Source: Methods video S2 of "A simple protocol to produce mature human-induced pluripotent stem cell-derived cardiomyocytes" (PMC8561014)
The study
A protocol that cultures cardiomyocytes derived from human induced pluripotent stem cells in a fatty acid- and galactose-containing, glucose-free maturation medium, on plastic coverslips micropatterned by drawing 20 micron lapping paper across them in one direction and then coated with fibronectin.

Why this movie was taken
It illustrates cells plated on such a patterned surface and kept in maturation medium. It is a single greyscale, apparently label-free transmitted-light view, with no fluorescent marker mentioned. No drug or genetic treatment is stated. The paper mentions two hiPSC lines (CUSO-1 and CUSO-2) but does not say which is shown. Cell age, frame interval, playback speed and scale are not given, and no clock or scale bar is visible in the frames supplied. Individual structures are not labelled; the paper does not say which lines are surface pattern and which are cells.

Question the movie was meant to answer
What, if anything, moves in the cell layer during the recording, where, in what direction, and with what timing across the field?

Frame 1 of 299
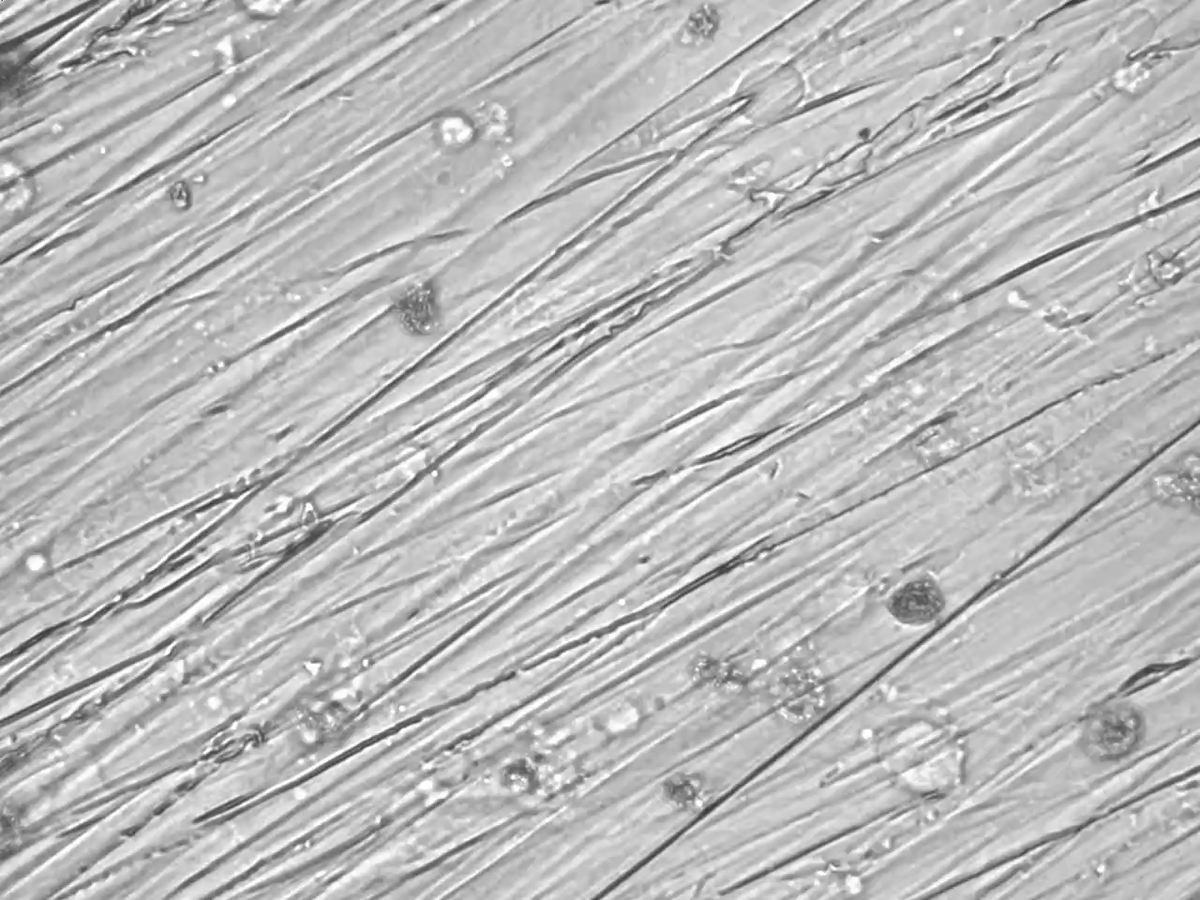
These human iPSC-derived cardiomyocytes are attached to a fibronectin-coated plastic coverslip whose one-directional scratches act as a guide. In other work, grooves align the cells' actin and make their contractile motion more directional (PMC11065454), so cells here should shorten mostly lengthwise. A beat starts when an action potential opens L-type calcium channels. The entering calcium releases more from the sarcoplasmic reticulum, and actin and myosin pull until calcium is pumped away. Gap junctions normally pass the excitation from cell to cell, so a connected layer can twitch almost together. The glucose-free medium with fatty acids and galactose pushes the cells toward mitochondrial oxidation, the fuel use of mature heart muscle.

Here the field shares one dominant diagonal axis, consistent with contact guidance, although without a label the scratches and the cell borders look alike. The long, straight, uniform line across the lower side is probably a scratch. Many other strands may be too, including kinked ones, because abrasive paper can leave torn edges; granular patches and the smooth, pale areas between strands are better candidates for cells. The rounded, dark granular bodies are probably dead or detached cells resting on the layer. A still image cannot show whether the cells are contracted or relaxed. Motion will test that: beating cells should move and return, while scratches in the plastic should stay fixed.

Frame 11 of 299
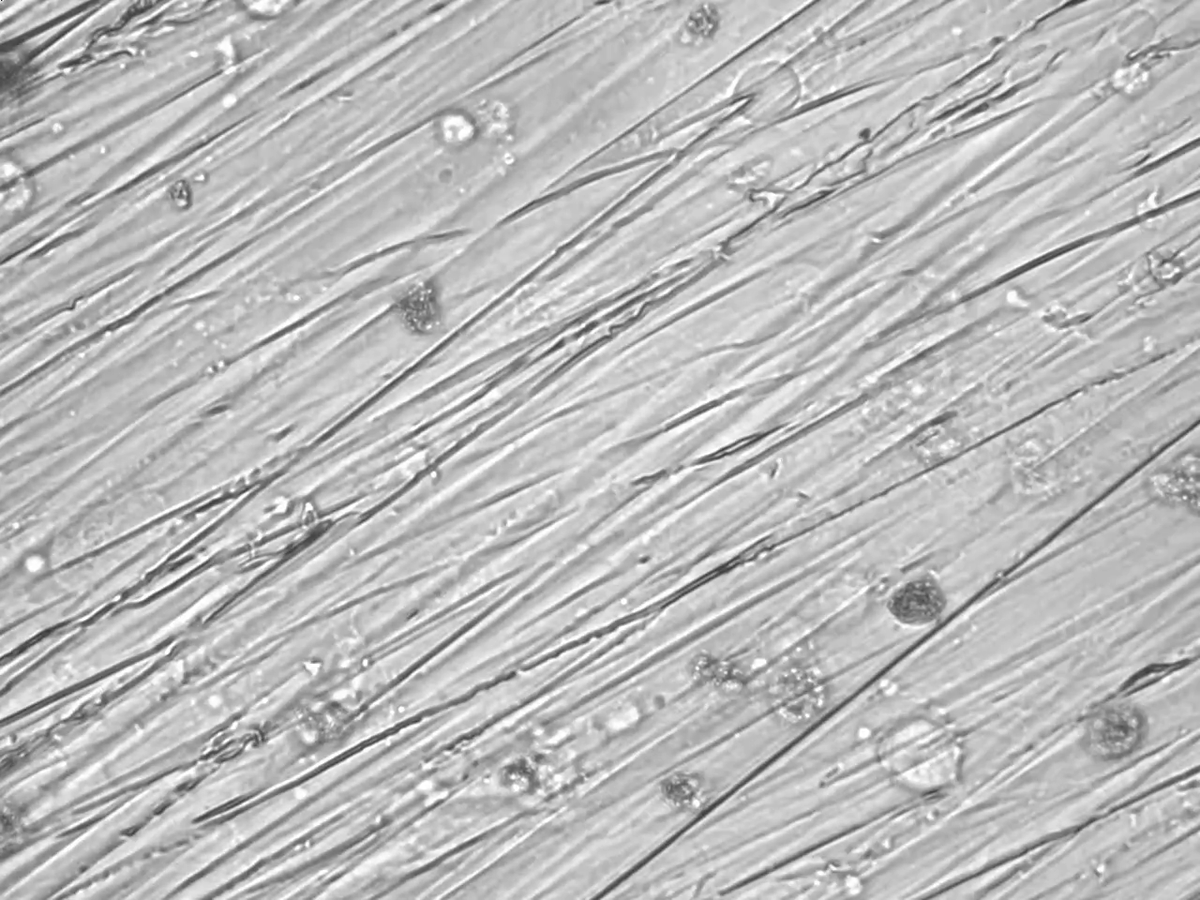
The cardiomyocytes are finishing the relaxation of a beat that began before the recording. During the first four or so frames, granular bodies and patches in widely separated parts of the layer slide back together along the shared axis, and then hold still, with a slow settling to about frame 11. The small bright body at the left edge and the dark granular body touching the straight scratch-like line both recoil in this way, while the line itself stays put. That difference separates moving cells from fixed plastic and argues against stage drift.

The likely cause is falling cytosolic calcium: as it is pumped back into the sarcoplasmic reticulum or out of the cell, troponin again blocks actin, and the stretched attachments and neighbours pull the shortened cells back to resting length. Calcium is not imaged here, so this is inferred from the recoil. The layer then enters rest and waits for the next action potential.

Fine lines along the common axis continue across the pale, rounded body near the lower edge. They probably belong to the grooved plastic beneath it, so part of the layer's apparent alignment is likely surface texture rather than cell shape.

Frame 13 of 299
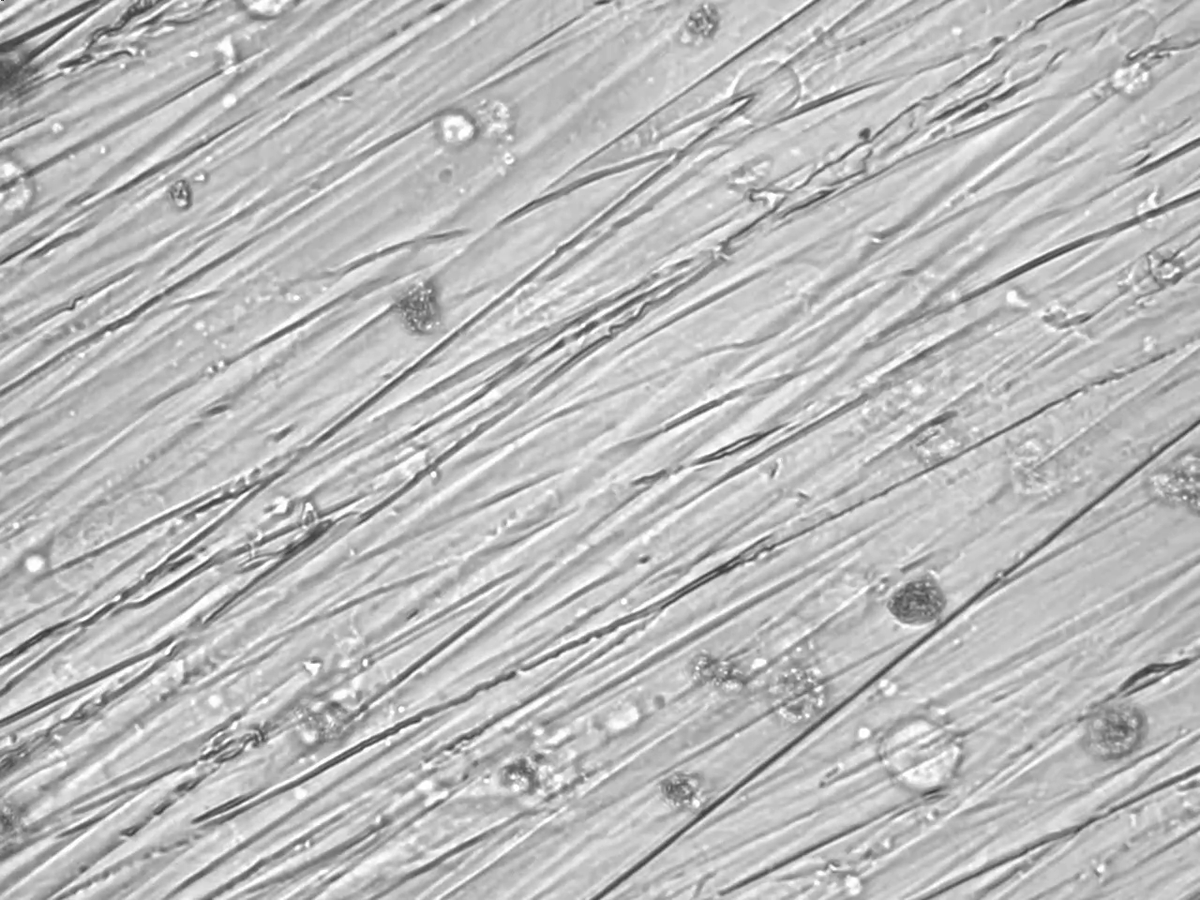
One cell twitches alone while the rest of the layer stays at rest. Within about two frames, the pale rounded body near the lower edge draws in its lower-right rim by roughly a twentieth of its width, so its angular outline becomes rounder. The granular bodies, strands and scratch-like line around it do not move, which argues against a focus change or a shift of the dish.

The pale body is therefore probably a living, rounded-up cardiomyocyte rather than debris. Myosin pulling on actin after a rise in calcium would retract a poorly spread rim quickly, because few attachments resist it. The trigger could be a spontaneous action potential in that cell, or a local release of calcium from its sarcoplasmic reticulum without one; the outline alone cannot tell these apart.

The silence of the neighbours suggests that this cell is weakly connected to them, or that a single cell supplies too little current to bring a large resting layer to threshold. In modelling work, surrounding healthy cells act as an electrical sink that suppresses such isolated events (PMC13351706).

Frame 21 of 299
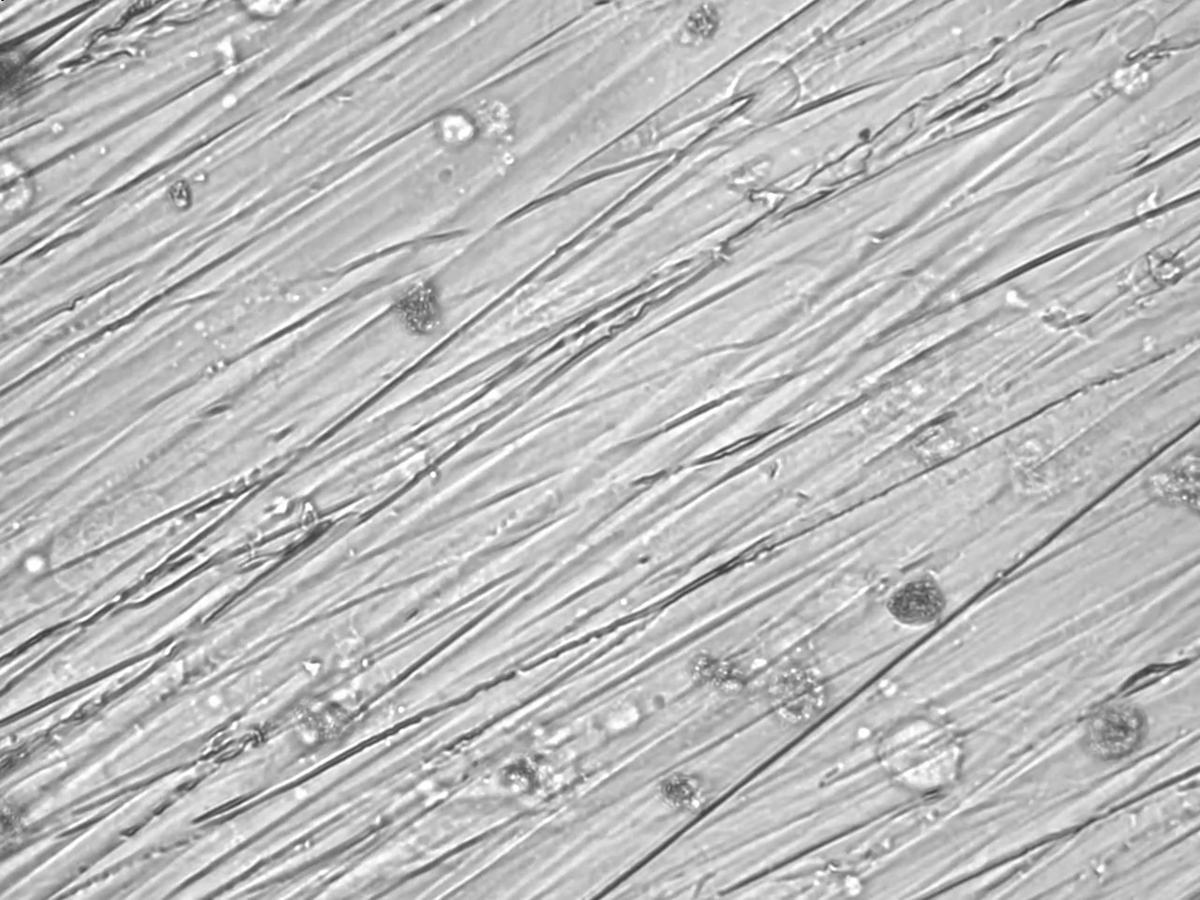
The layer remains at rest and shows no beat, while the pale rounded cell relaxes from its solitary twitch. Its lower-right rim slides back outward over a few frames, so the outline is angular again by the end. Retraction in about two frames and a slower return fit a brief contraction followed by calcium removal, and this recovery strengthens the reading that the cell is alive.

From about frame 14 to frame 20 the entire field jumps together, scratches included, mostly across the shared axis, and blurs slightly. Scratches in plastic cannot shorten, so this is a knock to the dish or microscope, not a contraction. Once that common jump is allowed for, the granular bodies and patches keep their spacing.

Neighbouring cardiomyocytes never follow the pale cell, so its activity did not spread. The others are probably between spontaneous action potentials. In other work, hiPSC-cardiomyocytes fire spontaneously largely because they have little inward-rectifier potassium current to hold the membrane at rest (PMC10751953), so the present stillness need not last.

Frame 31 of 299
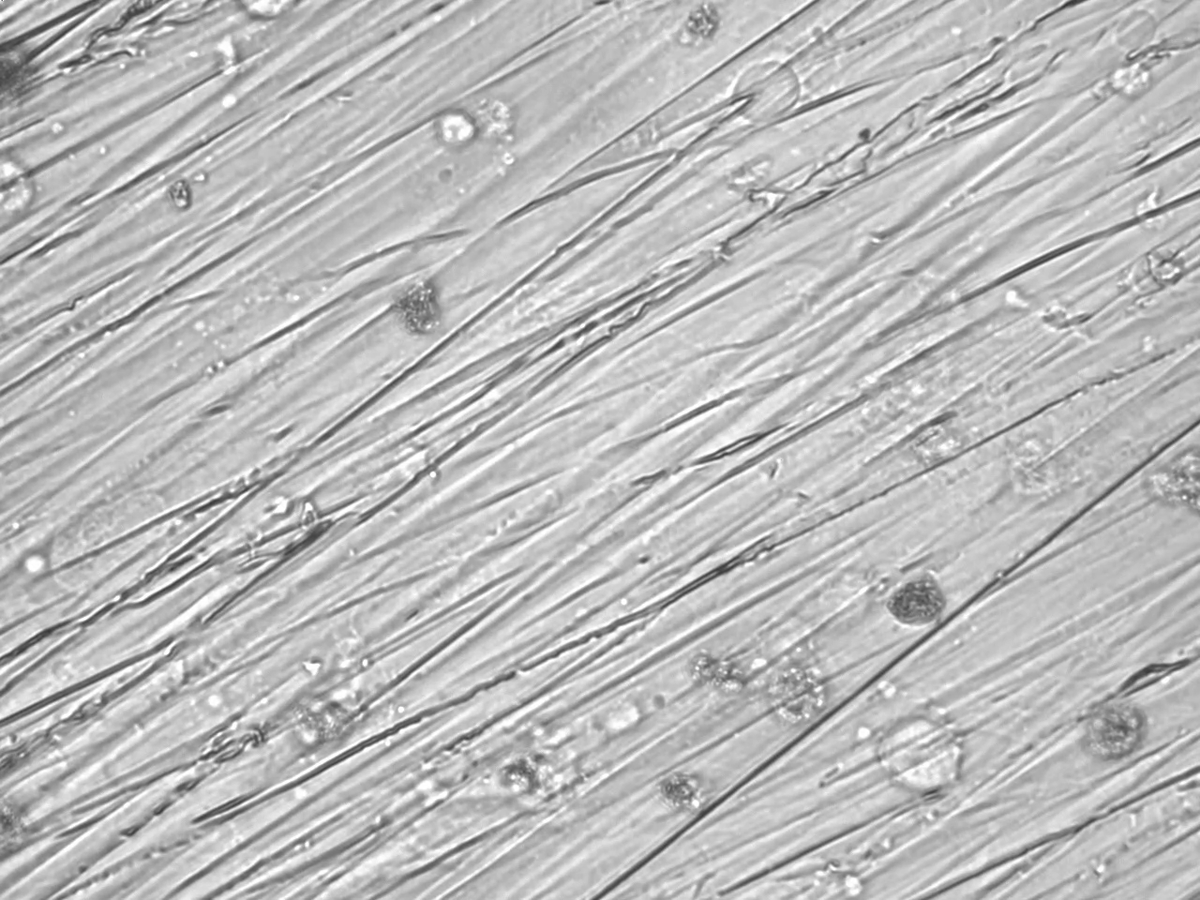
The cardiomyocyte layer remains mechanically quiet. Strands around the granular cluster in the left-centre keep their bends and their distances from the neighbouring dark granular body, with no pull along the shared axis and no recoil. Slight differences in edge contrast there do not build in one direction, so they are not evidence of shortening. The pale rounded body also holds its resting, angular outline, so its earlier twitch was brief and did not repeat here.

Relaxed cells between action potentials remain the likeliest explanation, probably with cytosolic calcium too low for troponin to let myosin pull strongly. Stillness alone cannot show that the cells are electrically silent, however: firm attachment to the stiff plastic could let myofibrils develop tension with very little visible shortening. Neither excitation nor its spread can be timed from this interval.

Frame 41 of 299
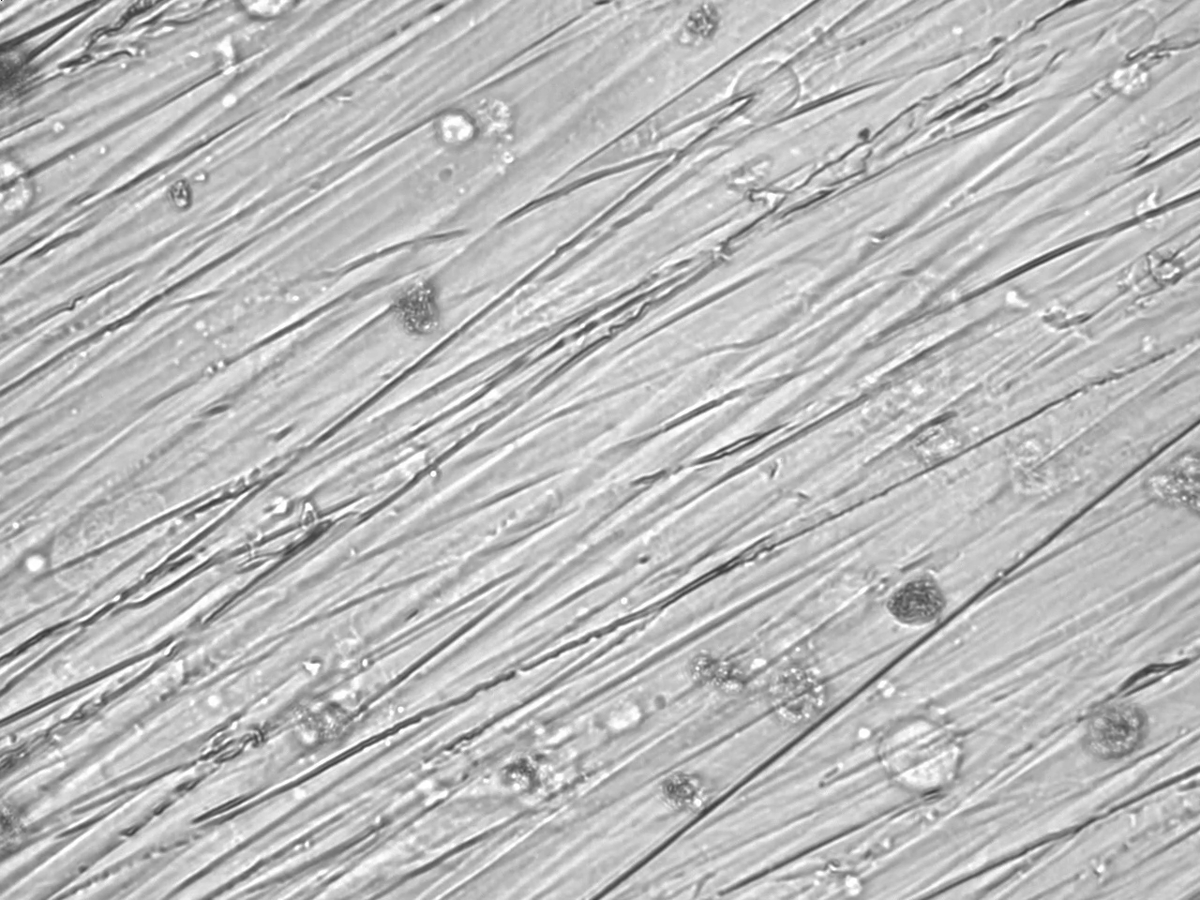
The cardiomyocytes end a long rest and begin a coordinated beat in the last frame of this interval. Until about frame 39 the granular bodies, patches and strands hold their places, as expected of relaxed cells with low cytosolic calcium. At frame 40 the pale rounded cell starts to draw in its rim. At frame 41 most parts of the layer that carry visible texture move in the same step: the dark granular body beside the scratch-like line is pulled up the shared axis, as is the bright body at the left edge, while the scratch itself does not move.

Such a common start across the field is expected if gap junctions link the cells electrically. In other hiPSC-cardiomyocyte sheets, excitation travels at about 0.2 metres per second (PMC7511828), fast enough to cross a millimetre in about 5 milliseconds, so one video frame may be too slow to show it spreading.

The dark rounded bodies probably act as passive markers, dragged by living cells beneath or beside them. The pale cell's lead of one frame may mean that a poorly attached cell shortens more readily, or that it fired first; the sequence alone cannot decide.

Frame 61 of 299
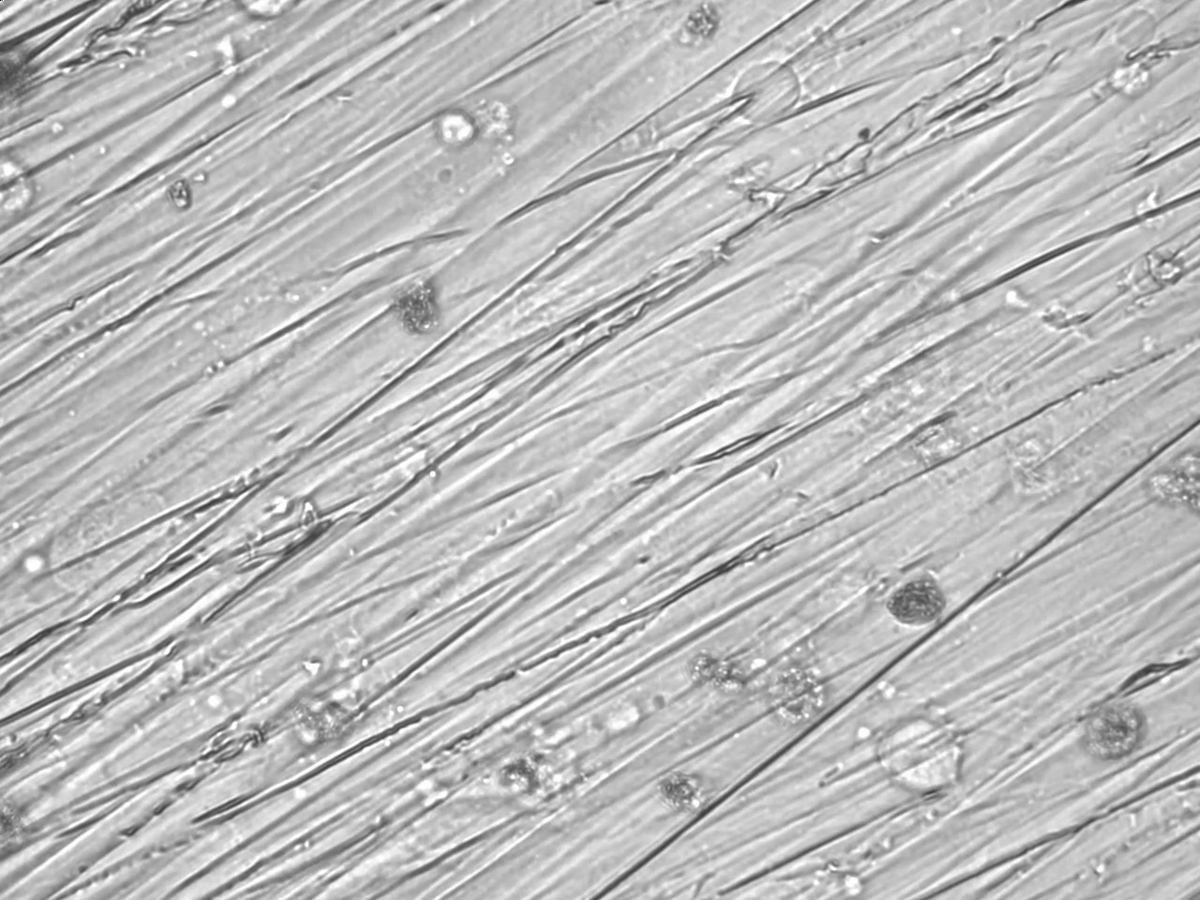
The cardiomyocyte layer completes a full, coordinated beat here. The pull grows for roughly 5 to 10 frames after frame 41, the bodies have moved halfway back by about frames 52 to 55, and most are at rest again by about frame 60. The largest excursions, in granular bodies carried by the layer, are about a tenth of a body's width.

Movement runs along the scratches, but not all one way. The dark granular body in the upper left, the patch at the right edge and the granular body beside the dark spindle-shaped strand are pulled leftward or down the axis, whereas the bright left-edge body and the dark body touching the scratch-like line are pulled up it. Opposed motion is what cells shortening between fixed anchors should produce, and a drifting stage could not. Aligned myofibrils would explain the shared axis.

Myosin presumably pulls while calcium released from the sarcoplasmic reticulum occupies troponin, and reuptake lets the layer recoil. The scratch-like line and the long kinked strands stay fixed. The pale rounded cell becomes more angular as the beat develops, probably stretched by its stronger neighbours.

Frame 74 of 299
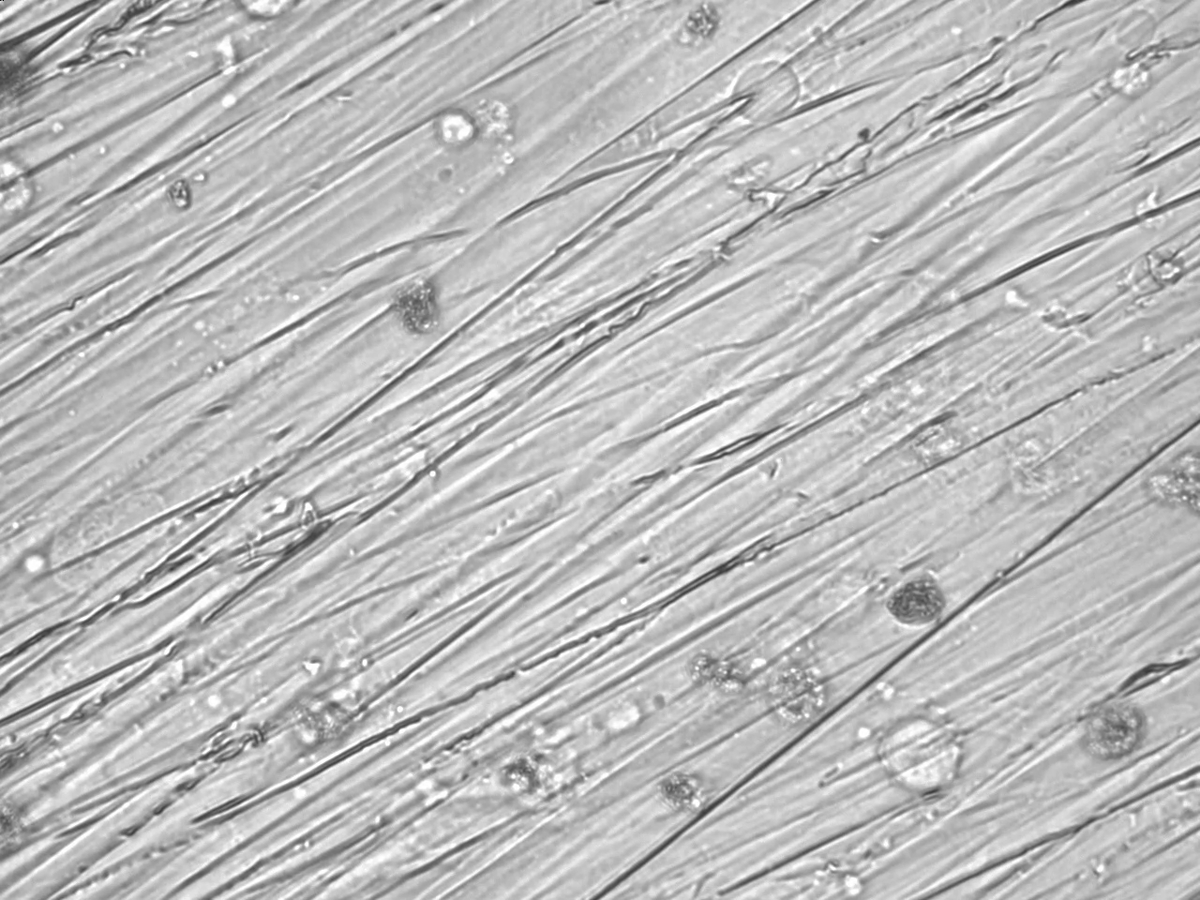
The cardiomyocyte layer rests through this interval, while the pale rounded cell twitches alone again. From about frame 71 its lower-right rim draws in over two frames and starts to slide back by frame 74, exactly as in its earlier solitary twitch. The granular bodies, the long kinked strand and the paired granular cells keep their spacing throughout, so the event does not spread.

The layer itself is in diastole after the beat that ended near frame 60. Calcium is probably low in its cells, and their membranes are drifting toward, or waiting for, the next action potential.

The repeat makes chance or focus an unlikely cause for the pale cell's behaviour and points to a second, separate source of activity. A spontaneous action potential or calcium release confined to a rounded, poorly coupled cell would fit. Its twitch stays above half its height for only four or five frames, compared with roughly twelve for the layer's beat, perhaps because a loosely attached cell shortens against little load and recovers sooner.

